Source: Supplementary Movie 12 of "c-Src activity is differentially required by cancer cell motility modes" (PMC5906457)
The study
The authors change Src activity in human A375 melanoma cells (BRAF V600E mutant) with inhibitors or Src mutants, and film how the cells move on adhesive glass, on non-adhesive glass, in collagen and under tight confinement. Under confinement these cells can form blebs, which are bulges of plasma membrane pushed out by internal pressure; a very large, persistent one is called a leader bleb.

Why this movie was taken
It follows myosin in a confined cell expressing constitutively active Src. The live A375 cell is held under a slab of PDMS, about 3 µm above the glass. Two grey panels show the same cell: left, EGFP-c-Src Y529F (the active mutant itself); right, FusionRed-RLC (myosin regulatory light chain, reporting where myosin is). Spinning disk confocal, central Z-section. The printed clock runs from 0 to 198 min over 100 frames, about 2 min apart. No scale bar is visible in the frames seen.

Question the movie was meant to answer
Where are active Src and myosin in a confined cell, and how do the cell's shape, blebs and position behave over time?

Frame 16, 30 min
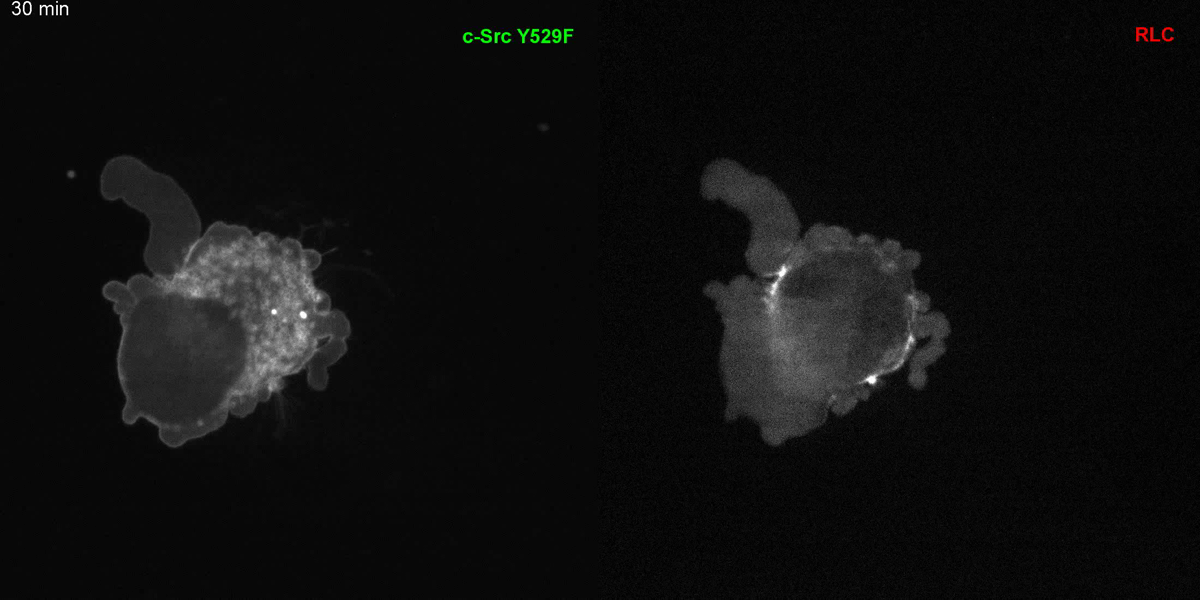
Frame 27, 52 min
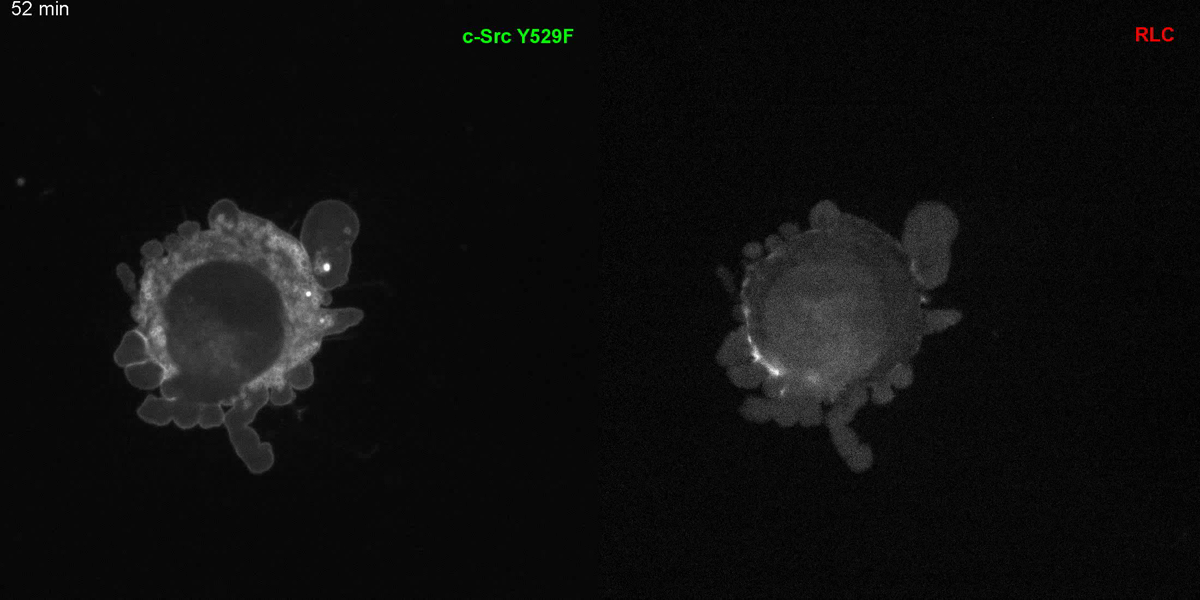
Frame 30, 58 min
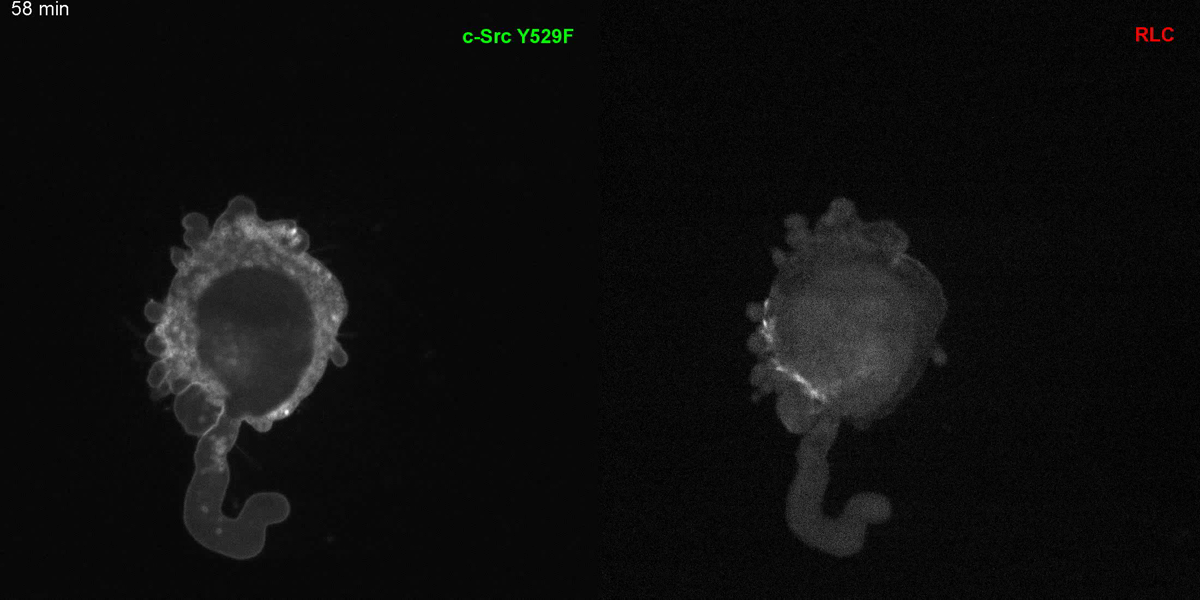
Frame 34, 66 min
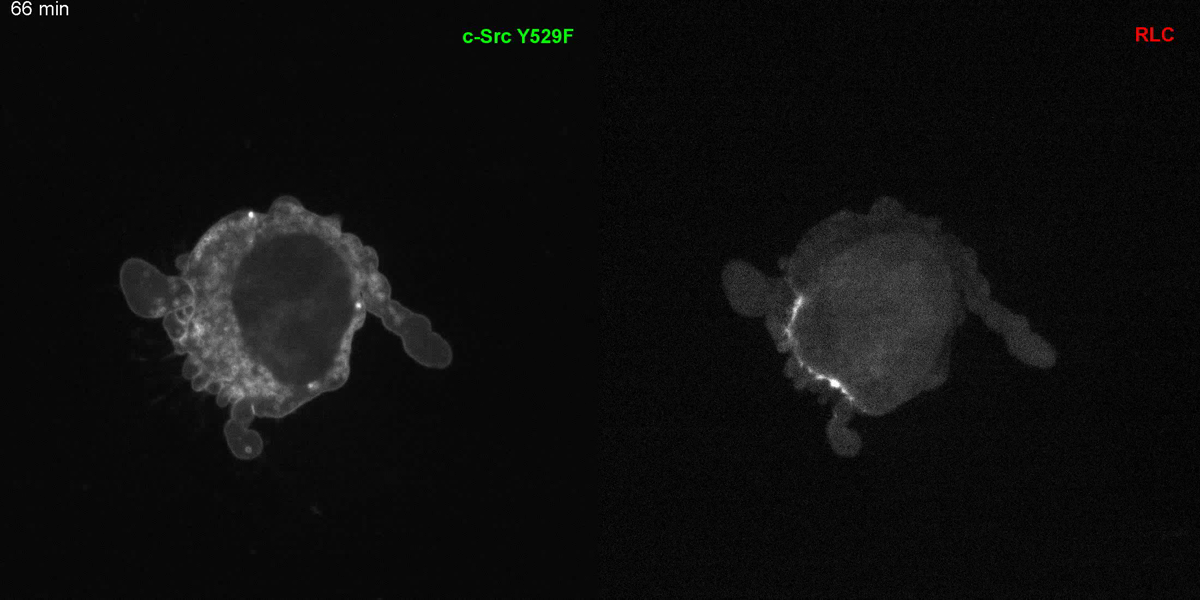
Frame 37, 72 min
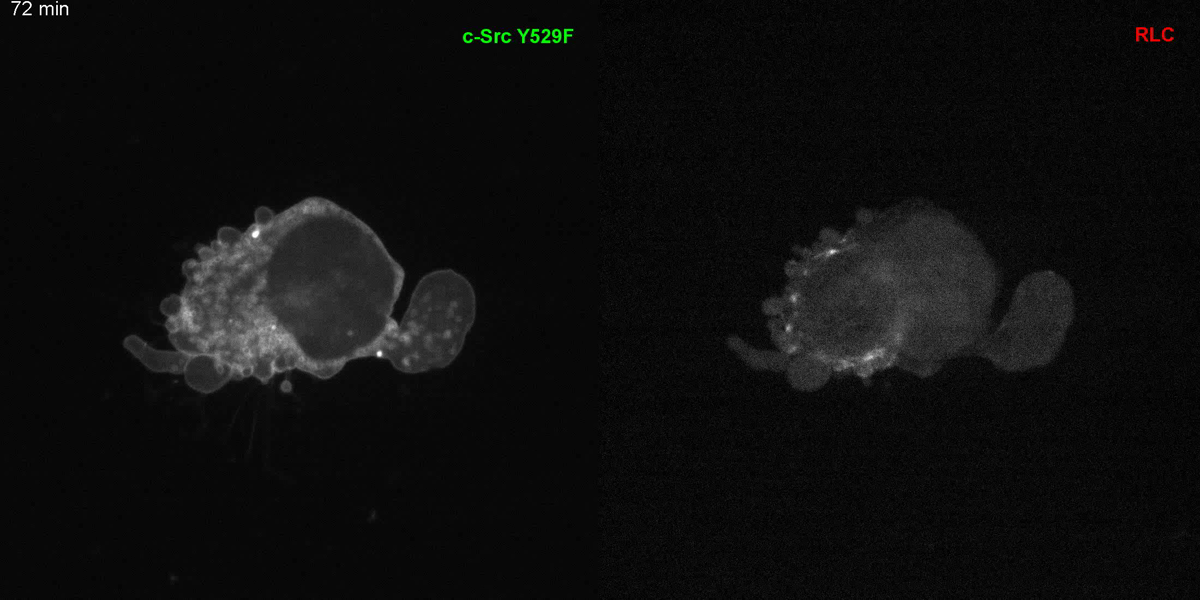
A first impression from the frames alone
Each emptied lobe may leave behind the next contractile rear, so polarity reorients and the cell goes nowhere. Seen: the first clear lobe (about 30-46 min) empties by 52 min, and RLC is then brightest at bleb bases where that lobe was. The next lobe (72-90 min) forms on roughly the opposite side. When it empties by 106-108 min, RLC again forms an arc at its former base, and the smooth bulge of 116-124 min lies away from that arc. Later lobes (about 150-158 and 170-192 min) point in other directions. Established: cortical myosin drives cytoplasm toward weaker cortex. Inference: the myosin boundary that closes a lobe is inherited as the new rear, making a slow relaxation cycle (lobe, basal myosin, emptying, rear, lobe elsewhere). This would explain strong contractility without net migration better than lack of polarity does. Only two cycles are clear in one cell, and body rotation complicates the angles.

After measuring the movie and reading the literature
Myosin sealing a bulge may become the rear
In one squeezed melanoma cell with overactive Src, the myosin band across the base of a large clear bulge stays as a contractile edge when the bulge empties (clear in two of two emptyings), and the bulge then wanders round the cell with myosin on its trailing side while the cell moves little.

What is missing comes first. No movie here tests whether the edge myosin is the same myosin as the lobe-base band, whether it causes the next lobe's position, or whether other active-Src cells do this. Everything below is one cell.

The first reader's sequence is in the pixels. At 36-48 min the cell is an organelle-filled body with a clear lobe at lower left, the nucleus straddling the boundary and a myosin band across the lobe's base. As the lobe drains, the band stays and becomes the lower-left edge, studded with small blebs. Myosin in that sector rises from a tenth of the perimeter mean to three times it, while the body turns only 9 degrees. The same happens at upper right at 88-114 min, although only half the band survives and the body turns 33 degrees. So 2 of 2 emptyings show it; a third sector converts gradually by 160-176 min, when rotation is poorly measured. Per-frame normalisation deals with bleaching.

The interpretation needs narrowing. The next lobe is on the far side in 1 of 2 transitions; the other opens about 45 degrees away in lab axes, about 90 in body axes, beside the surviving band. Over the movie the clear sector circulates counter-clockwise until about 96 min, then clockwise, with myosin on its trailing side in 96% of time points (90% after rotation correction). Randomised arcs and time-shifted arcs do not reach this, but with one reversal it amounts to two or three events. The match to the lobe 35-45 min earlier is marginal.

The best account is that the cortex sealing a lobe persists as a contractile edge and the next lobe opens where that edge is missing. Ordinary body-cortex behaviour without memory, or a travelling polarity, are fair rivals. The one myosin-labelled cell without the mutant that I scored did not show the trailing relation (60%, p 0.1); its blebs are narrow, so this neither proves Src dependence nor supports generality.

The paper reports patchy myosin (Fig. 5c') and non-persistent movement (Fig. 6, Fig. 7e), explained by larger secondary blebs, and shows neck myosin in leader blebs (Fig. 4a, Supplementary Fig. 4). It does not link patches to earlier lobes. The nearest opened paper, PMC4522647, has body-cortex myosin and bleb retraction but, in the passages read, no memory of lobe position. I rate it a plausible new case of a known kind. Next test: lobe and arc angles in many cells, and photoconversion of the base band.

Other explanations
(1) Ordinary bleb and leader-bleb cortex behaviour, about 25%: myosin is normally on the body cortex and at bleb necks, so draining a lobe simply leaves its base cortex as the edge, without memory. For: established neck and body-cortex myosin. Against: about 3-fold enrichment lasting tens of minutes and a later lobe displaced from it. This view shares the seen part and differs in the untested cause.
(2) Travelling cortical polarity (circus-like), about 17%: arc and lobe are one rotating pattern. For: continuous drift with trailing arc. Against: at 46-56 and 98-106 min the arc sits at the emptying lobe's own position, which steady rotation at fixed offset does not give. Partly compatible with the best account.
(3) Rigid body rotation carrying a fixed arc, about 3%: 9 deg in cycle 1 is far too little; 33 deg contributes in cycle 2; after 150 min the estimate is erratic.
(4) Nucleus wandering moves the clear sector and displaces myosin passively, about 5%: the nucleus straddles the lobe base and my lobe angle includes it.
(5) Bleaching, gain or repeated frames: excluded by normalisation and continuity. Out-of-plane blur of the band remains.

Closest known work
Nearest opened: PMC4522647 (passages): A375 leader blebs under agar, RLC on the dense body cortex, arriving about 30 s after bleb protrusion at retraction onset; leader bleb retraction after U0126. Same: myosin on body cortex and with retraction. Differs: seconds-scale small blebs or drug-induced retraction; passages read do not say where the next lobe forms. Left as new: tens-of-minutes persistence of a lobe-base band as outer edge, and its trailing relation to a circulating lobe, in one cell.
PMC5906457 (opened): the movie's own paper; patches and kinesis, not the sequence.
PMC9337749 (bleb review, searched inside for circus, rotation, travel, reorientation): no match.
Not opened, search openings only: PMC8253594 (cofilin at leader bleb necks, cortical turnover), PMC5010735 (run and tumble reorientation in zebrafish progenitors), PMC11068741 (rear myosin in confined monocytes), PMC4632591 (bleb cortex retraction model).
From memory, untested: circus movements of blastomeres and travelling cortical bulges in detached cells; searches did not retrieve them.

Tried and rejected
Against my reading: S11 bright RLC cell without the mutant: trailing-side agreement 60% (circular-shift p 0.1), no anti-alignment at any lag, and equal lag peaks at about -30 and +30 min (cosine 0.69 and 0.75), so no lead or lag; its blebs are narrow and the lobe was defined differently (largest protrusion outside the body), so it is an imperfect control. New lobe opposite: failed in 1 of 2 transitions (lobe 3 about 45 deg from lobe 2 in lab axes, about 90 deg in body axes). Lag match p about 0.05 only. Lower half of band 2 lost.
Failed or uninformative: first segmentation returned nothing, redone; clear-area fraction stayed 0.51-0.66 because it includes the nucleus; rigid rotation as full cause rejected for cycle 1. S10 (Y529F, F-tractin, ventral): lobes change direction but no myosin. S8 and S13 end in persistent leader-bleb migration out of the field; S9 keeps long blebs with slow drift. S13's panel is labelled paxillin although its legend says F-tractin.

